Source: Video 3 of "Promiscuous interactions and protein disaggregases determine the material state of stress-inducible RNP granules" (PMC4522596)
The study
The authors examine the material state of P bodies and stress granules in budding yeast and HeLa cells, and how they relate to protein aggregates and amyloid.

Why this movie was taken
Lsm4 is a P-body protein with a prion-like domain. Living budding yeast carry Lsm4-GFP (green), which shows where Lsm4 is. Left panel, labelled "Lsm4 (PB)": P-body state, induced by glucose starvation. Right panel, labelled "Lsm4 (Prion)": amyloid-like state, induced genetically by overexpressing untagged Lsm4 in a [PIN+] strain; the caption can be read as saying these cells were also glucose starved. Both receive 100 µg/ml cycloheximide (CYH), a translation inhibitor that traps RNAs on polysomes. Wide-field fluorescence; by the general methods, images are deconvolved maximum projections of 8–14 planes. There are 8 frames; the first is labelled "before" and the last 28.0 min. A scale bar is drawn, but its length is not stated for the movie. No untreated control is shown.

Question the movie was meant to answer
How does the Lsm4-GFP signal in each of the two states behave over time after cycloheximide is added?

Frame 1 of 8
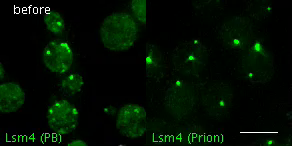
Lsm4 is a subunit of the Lsm1-7 ring, which binds the 3' ends of deadenylated mRNAs and promotes their decapping. From other work, glucose starvation blocks translation initiation, so ribosomes run off (PMC6720308) and the released mRNAs gather with decay factors in P bodies; Lsm4's Q/N-rich, prion-like tail helps this assembly (PMC5087693). In the starved P-body cells, Lsm4-GFP is split between two pools: several small foci per cell, many near the periphery and the brightest reaching three to four times the diffuse level, and a substantial diffuse pool. That pool is probably mostly cytoplasmic, though Lsm4 also belongs to the nuclear U6-binding Lsm2-8 ring (PMC5087693). The response is uneven, since the largest cell and the cell cut off at the left edge have almost no distinct foci.

In the prion cells, excess untagged Lsm4 was expressed in [PIN+] yeast, where Rnq1 prion is known to seed other Q/N-rich proteins. Lsm4-GFP reports that state by joining the aggregates: most cells hold one or two intense foci in a very dim cytoplasm, suggesting that most tagged protein has been sequestered, although differing display scaling could exaggerate the contrast.

Cycloheximide will freeze ribosomes on mRNA, cutting the supply of free transcripts. It therefore asks whether each assembly depends on continuing RNA input and exchange, as P bodies should, or is held together by protein-protein contacts, as amyloid should be. This frame precedes the drug, so it shows only starting distributions, not dynamics.

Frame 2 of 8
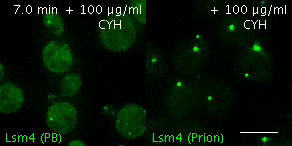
Within 7 min of cycloheximide, the P bodies have largely come apart. Across the starved cells, foci standing out at about twice the diffuse level or more fall from 12 to 3: one each in the top central cell, the lowest complete central cell and the small neighbour of the lower right cell. The foci fade relative to diffuse Lsm4-GFP in the same cells, which uniform bleaching cannot produce, so the protein has probably dispersed. Probably residual initiation keeps loading mRNAs onto ribosomes that can no longer run off, so P bodies lose RNA while their exchanging components leave faster than they are replaced. In other work, P bodies marked by Dhh1 in starved yeast also disassembled in cycloheximide faster than in solvent (PMC5096884). Spontaneous loss is unlikely, since starved, untreated cells in the study's Video 4 keep Lsm4 foci for 35 min, but that is a separate recording.

The prion cells keep nearly every focus, still compact and bright, and their cytoplasm stays dim, showing no obvious release of Lsm4. The exception is the left-edge cell, whose aggregate has lost about half its displayed signal, through a change of depth or real loss. Three aggregates have moved roughly a third of a cell diameter, so they probably travel as whole particles. Persistence fits stable protein contacts rather than continuing RNA supply, but does not prove amyloid.

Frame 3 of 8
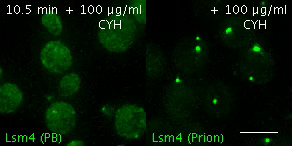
The remaining P bodies are still dissolving, though most of the loss had already happened by 7 min. By 10.5 min the top central starved cell has lost its focus, and the bright one in the lowest complete central cell has given way to a fainter spot a short way off. Dissolution is not uniform: the focus in the small neighbour of the lower right cell still stands about three times above its dim surroundings, and the lower right cell's edge focus is a little clearer than before. These may be resistant remnants or brief re-condensation. Elsewhere the protein is mostly no longer condensed and the diffuse pool persists.

Most prion aggregates stay intense and compact. They shift in different directions in different cells, so they probably drift or are carried through the cytoplasm as intact particles. The upper cell's aggregate now looks elongated, perhaps two touching aggregates or movement during the z-stack. The left-edge cell has lost its visible focus. That aggregate had already dimmed by half, so dissolution is possible, but the cell is cut off by the field and movement out of view or out of the sampled depth would look the same.

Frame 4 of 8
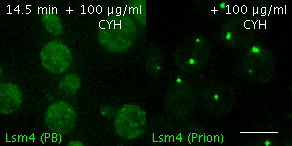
By 14.5 min P-body disassembly is at its furthest so far: Lsm4-GFP is nearly even through most starved cells, and the edge spot of the lower right cell has faded. The lowest complete central cell keeps only a weak spot near its margin. One clear exception remains, the focus in the small neighbour of the lower right cell, still about twice as far above background as that cell's dim diffuse signal. So at least one P body has resisted the drug, or is being maintained.

Most prion aggregates remain condensed yet mobile. In the two-focus cell, the larger has moved over a third of a cell diameter while the smaller barely moved, so the two are separate particles. The upper cell's aggregate is still elongated but differently oriented, suggesting that it turned as a unit. The right-hand cell's smaller focus has abruptly lost about half its signal, either by leaving the sampled depth or by losing Lsm4. A focus is visible again in the left-edge cell, but at less than a quarter of its starting signal, so movement alone does not settle whether it lost Lsm4. A bright, compact aggregate has appeared in the cell at the top edge, where none was seen before; it probably came in from beyond the field or depth, since its full size makes assembly within 4 min less likely.

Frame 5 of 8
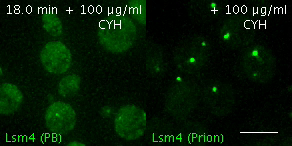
At 18 min the starved cells remain in the dispersed state, with Lsm4-GFP mostly diffuse, but P-body assembly is not wholly abolished. The lowest complete central cell, which had only a weak marginal spot at 14.5 min, shows one small focus at just over twice the diffuse level. The small neighbour of the lower right cell keeps its focus, now near its middle, and the lower right cell has one at its outer edge. A few Lsm4-bound mRNAs may have condensed, or surviving particles may have moved into better focus; single foci in three cells are not a general recovery.

Most prion aggregates keep their Lsm4 while still moving, including the one that came into view at the top edge. The focus in the lower central cell has shifted by roughly a quarter of a cell diameter, and in the two-focus cell it is now the smaller particle that moves most. The elongated aggregate in the upper cell looks two-lobed, favouring two touching particles. The right-hand cell's dim focus persists without further obvious fading. The bottom-edge aggregate is gone from view, but may simply have left the field. Cytoplasmic signal shows no clear rise that would indicate release.

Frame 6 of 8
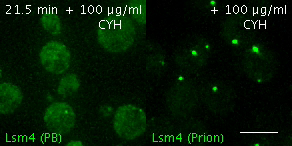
The starved cells still hold most Lsm4 in the dispersed pool, with only sparse condensation. The same three cells carry a focus as at 18 min: the lowest complete central cell, where it lies about a quarter of a cell diameter from the last one, the lower right cell at its margin, and that cell's small neighbour. Recurrence in the same cells makes a passing fluctuation less likely. Either a few small, mobile P bodies have survived, or some Lsm4-bound mRNA escapes polysome trapping and keeps supporting them.

The main prion aggregates remain bright and mobile. In the two-focus cell the particles have drawn closer without merging, while the lower central cell's focus hardly moved, so movement differs from cell to cell. The right-hand cell's dim focus has moved to the cell edge and is slightly clearer, so at least some of its changes may reflect depth. An aggregate is again visible at the bottom edge, supporting movement out of view rather than dissolution. The upper cell's aggregate has moved and looks more compact, with no separate lobes. This weakens the two-particle reading; the lobes may overlap in projection, or motion during the z-stack may have created them.

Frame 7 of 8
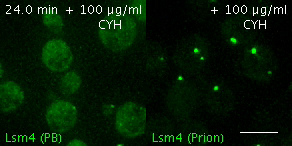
The starved cells continue to hold nearly all their Lsm4 in the dispersed pool at 24 min, while the few small P bodies persist and change place rather than multiply. The lowest complete central cell's focus is now at its edge, a little weaker than before, and the one in the small neighbour of the lower right cell is clearer and lies on the side facing that cell. The lower right cell's marginal spot has weakened. With minutes between frames, a mobile surviving particle and one that dissolves and re-forms elsewhere would look the same, so turnover is not shown.

Most prion aggregates keep their Lsm4, and over this interval the smaller ones travel farthest. In the two-focus cell, the small particle has moved to the other side of the larger one and remains separate; in the right-hand cell, the dim focus has shifted along the cell margin while its bright partner barely moved. Size-dependent diffusion is possible, but the two-focus cell's larger particle made the bigger move between 10.5 and 14.5 min, so size alone does not set the motion. The upper cell's aggregate is more elongated again, so its compact appearance at 21.5 min may have been only a change in orientation.

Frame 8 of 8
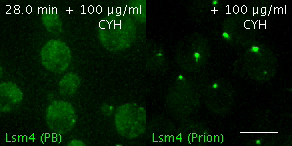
The starved cells end in the dispersed state: at 28 min Lsm4 is still mostly diffuse, with about three clear foci where there were 12 before the drug. The lowest complete central cell has one near its margin, the lower right cell has a faint one, and the small neighbour's focus has been present at every time point. Residual condensation therefore persists without rebuilding the starting population, probably because cycloheximide still limits free mRNA.

Most prion aggregates have stayed compact and bright, but not all held their signal. The left-edge cell's focus and the right-hand cell's smaller one end at about a quarter of their starting signal, by real loss or change of depth. In the two-focus cell, the small particle is no longer separate and the larger one carries a thin tail. Total focus signal in that cell is almost unchanged since 24 min, so the small particle has probably joined or overlapped the larger rather than dissolved; fusion is not shown. The right-hand cell's bright aggregate has changed its long axis, probably by turning. The bottom-edge aggregate is back within the field, supporting movement rather than dissolution.

Lsm4 thus forms one assembly that largely disperses after cycloheximide and another that mostly does not. This fits dependence on mRNA supply in the first only, though RNA is not imaged and resistance alone does not prove amyloid.

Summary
Glucose starvation is known to block translation initiation, releasing mRNAs that gather with decay factors, including Lsm4, in P bodies. Before cycloheximide, most starved cells here hold several Lsm4-GFP foci above a diffuse pool. By 7 min foci at about twice the diffuse level or more have dropped from 12 to 3, and by 14.5 min to 1; from 18 to 28 min two or three are seen at a time. Contrast falls within each cell, so uniform bleaching is not the cause and Lsm4 has probably dispersed. A few P bodies are exceptions: the focus in the small neighbour of the lower right cell is present at every time point. Trapping mRNA on polysomes probably starves the P bodies of RNA.

In the prion cells, Lsm4-GFP sits in one or two intense foci within a dim cytoplasm. Most remain compact through 28 min, although they move, and the cytoplasm does not visibly brighten. Two lose signal: the left-edge cell's focus halves by 7 min, vanishes at 10.5 min and returns much dimmer, and the right-hand cell's smaller focus halves between 10.5 and 14.5 min. Changes in depth or real loss could explain both.

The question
After cycloheximide, Lsm4-GFP disperses from most P bodies within 7 min and stays mainly diffuse, whereas most prion-state foci persist for 28 min. The movie answers the descriptive question clearly: frames 1 and 2 show the rapid difference, and frames 3 to 8 show that it lasts, with a few residual P bodies and two dimmed prion foci as exceptions. It answers the mechanism only partly. It has no untreated control, but starved, untreated cells in the study's Video 4 keep their Lsm4 foci for 35 min, and in other work starved yeast lost P bodies faster in cycloheximide than in solvent (PMC5096884). Spontaneous loss is therefore unlikely. RNA is not imaged, few cells are shown, and the brightest prion foci are saturated while background noise rises, so gradual Lsm4 loss cannot be measured. Persistence fits stable protein contacts but does not prove amyloid, and the two states also differ in Lsm4 dose and possibly in starvation.

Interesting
First, some P bodies resist. One small cell keeps a focus throughout, and the lowest complete central cell shows a small one in nearly every frame. Some mRNA may escape polysome trapping, or some P bodies may be more stable. I am confident that the foci are real, but unsure whether each is one lasting particle. Fast volumetric imaging with a second P-body marker and labelled mRNA, with and without drug, would distinguish these.

Second, in the right-hand prion cell the smaller focus falls to about a quarter of its starting signal while its larger partner stays bright. Small aggregates may be less stable, or may lose Lsm4 to larger ones. Confidence is low because depth could explain it, and the two-focus cell's small particle stayed bright until it joined or overlapped its partner. Integrated intensity through full stacks and photobleaching of each focus would test it.

Third, prion aggregates move to different extents, and the two-focus cell's pair ends as a single tailed object with nearly unchanged total signal. Aggregates may stick together. I am sure of the movement, but not of joining. Size does not obviously set it, since the larger of the pair sometimes moved more. Tracking many aggregates, with and without actin disruption, and imaging at short intervals would test both.

